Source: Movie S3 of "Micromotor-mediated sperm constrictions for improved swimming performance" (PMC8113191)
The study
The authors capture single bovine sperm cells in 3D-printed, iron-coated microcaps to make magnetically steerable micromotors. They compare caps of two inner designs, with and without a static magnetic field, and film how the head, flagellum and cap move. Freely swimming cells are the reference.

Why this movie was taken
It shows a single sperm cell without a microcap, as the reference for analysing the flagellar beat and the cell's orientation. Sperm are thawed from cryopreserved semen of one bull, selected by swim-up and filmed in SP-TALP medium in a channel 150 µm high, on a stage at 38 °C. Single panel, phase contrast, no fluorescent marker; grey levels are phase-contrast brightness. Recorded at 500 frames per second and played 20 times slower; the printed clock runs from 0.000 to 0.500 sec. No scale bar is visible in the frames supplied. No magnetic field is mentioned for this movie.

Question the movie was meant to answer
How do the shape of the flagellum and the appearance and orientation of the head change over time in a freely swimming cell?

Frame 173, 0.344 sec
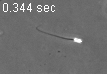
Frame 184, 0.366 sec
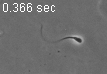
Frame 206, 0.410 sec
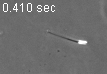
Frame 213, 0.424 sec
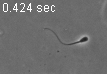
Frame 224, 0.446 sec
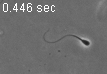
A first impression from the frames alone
A loose particle is drawn toward the passing sperm and wobbles with the beat, acting as an accidental flow tracer. Seen: the particle barely moves for about the first 0.25 sec. As the cell passes, it shifts toward the swim path by up to about a quarter of a head length (roughly 2-2.5 µm if the head is 9 µm). It is closest near 0.384 and again at 0.466-0.470 sec, and partly moves back each time. The smaller specks stay put, so stage drift or image jitter does not explain it. Established: a tail-driven swimmer is usually a pusher, which on average draws fluid in from its sides, with a larger oscillating flow over each beat. Inference: the particle is free and reports both the reversible flow and a net inward draw. The notes treat thrust only through the cell's own motion, so this is the only external readout of the fluid in the movie. The two near approaches are about 82 ms apart, closer to the slow projected sway of the cell than to one 48 ms beat.

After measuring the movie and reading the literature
Loose particle sways with a passing sperm's tail
A loose speck beside one swimming bull sperm moves in step with the nearest stretch of tail, inward as the tail swings away and outward as it swings back, which is how ordinary viscous flow should carry it; a lasting pull toward the sperm is not shown.

A sperm tail beating in water drags nearby fluid sideways with it. The first reader suspected that a dark speck beside this bull sperm was reporting that flow, and was being drawn in. The first half holds up; the second is not shown. Depth and wall distance are unknown, and nothing was perturbed, so the cause is inferred.

Tracking all 251 frames shows the speck truly moves. It shifts toward the swim path by 1.77 px at 0.384 s, is within 0.13 px of its start at 0.434 s, shifts 2.65 px at 0.458 s, and is at 1.59 px and moving out when the clip ends. One pixel is about 1 µm if the head is 9 µm. Moves of 2.6 px in 24 ms are about three times the 99.9% Brownian limit.

The reference specks need correcting. Two of four never move; one (R) moves in step at about a third of the amplitude; a distant one (B) moves independently. That excludes common drift.

The nearest tail segment sets the timing. Sideways velocities of particle and tail correlate at 0.79 with zero lag, and the best lag shifts along the tail as the bending wave travels. The particle goes with the tail: furthest in when the tail has swung away, furthest out when it is closest. A force-balanced point-force model from the traced tail gives r about 0.86 for sideways motion without a fitted gain. It underestimates the size by 20-50%, fits motion along the path poorly and misses its net shift.

Movie S4, a capped cell, is the independent test. Of 22 tracked specks, four exceed a search-corrected 99% null for following the tail, all among the six mobile specks alongside it; none of the other 16 do.

The same movie weakens the inward draw: of those four, two end nearer the tail and two farther. In S3, R hardly shifts, and the main speck's last cycle is unfinished.

Rolling probably explains the 82 ms interval. Head flashes imply 8 Hz rolling, and tail and particle have lines near 12 and 28 Hz, as a 21 Hz beat plus and minus the roll would give. Only one of R's three main lines agrees, so this stays an inference from one cell.

I found no report of the speck motion or measured flow in the paper's searched text, Figs 1-4 or three-page supplement. Loop-like tracer paths near swimming algae are known, and calculated human sperm flow has the same strong lateral, alternating character. This is an expected example of known physics, useful mainly because existing footage already contains it.

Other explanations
(a) Net inward draw, as the first reader proposed: about 0.15 that it is shown by a real cycle-averaged effect here. For: mean position after 0.37 s is inward, and the force-balanced model sums to 0.55-0.96 px inward over 0.16-0.5 s (observed 2.2). Against: return to 0.13 px at 0.434 s; the clip ends moving outward at 1.59 px; Brownian spread over 0.5 s is 0.7-1.0 px; R nets only about 0.15 px. In S4, of the four specks that follow the tail, two end nearer it and two farther: projecting the net shifts of a check on the sideways axis of a check gives about 2.2 and 1.6 px inward, 1.3 and 1.7 px outward. So 1 clear inward case in S3 and 2 of 4 in S4.
(b) Brownian motion alone: below 0.01. The 24 ms excursion is about three times the 99.9% limit and tracks the tail.
(c) Stage drift or jitter: below 0.01. B and R move differently.
(d) Tracking artefact from halo or pixel locking: below 0.03. Pixel locking cannot give 2.6 px; the spot visibly moves in raw frames; S4 repeats it.
(e) Direct contact: below 0.02. Nearest traced tail point is 7.0 px away in projection.
(f) Bulk channel flow: below 0.05. B does not share the motion.

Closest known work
PMC4992151 (Jeanneret 2016; passages opened). Same: micron-size particles displaced by passing eukaryotic flagellates, with loop-like trajectories from the far-field flow described as already known; it cites direct flow measurements (Drescher 2010) and 'Oscillatory flows induced by microorganisms' (Guasto 2010), neither opened. Differs: Chlamydomonas, front-mounted flagella, focus on rare entrainment jumps.

PMC6197292 (Ishimoto 2018; passages opened). Nearest for sperm. Same: flow computed from filmed waveforms; in watery medium it has large lateral forces and alternates between pusher and puller during the beat, with a pusher mean. This predicts back-and-forth motion like that seen here. Differs: human sperm, calculation, no tracer.

PMC8387022 (title and abstract opening only): rolling of bovine sperm; no tracer flow there. PMC6366169 (title and abstract opening only): limits of simplified Stokes models for sperm-like swimmers.

What is left as new: an observed, unplanned tracer record beside one free, rolling bull sperm and one capped one. My searches found no measured tracer flow beside a bull sperm, but they cover only open titles and abstracts, so such a measurement may exist.

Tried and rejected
The first tail trace failed on a library argument and was redone; overlays follow the tail in the frames shown, with some missing distal tail. The model without force balance fits y similarly but predicts +3.5 px forward x drift (observed -1.4), so the balanced version was kept. Circular-shift nulls were dropped as a main test: few independent cycles, and B in x also passes. A broad S4 spot screen had a faulty distance measure, its mask including the particles, and was replaced by amplitudes at the tail frequency and then by direct correlation with the tail. In a check, specks (27,84) and others beyond the tail end show negative zero-lag r down to -0.53; these were not tested against a two-sided null. Movie S5 particle 'b' was lost to the cap and discarded. Distance to the tail alone predicts the inward shift poorly (r 0.36).

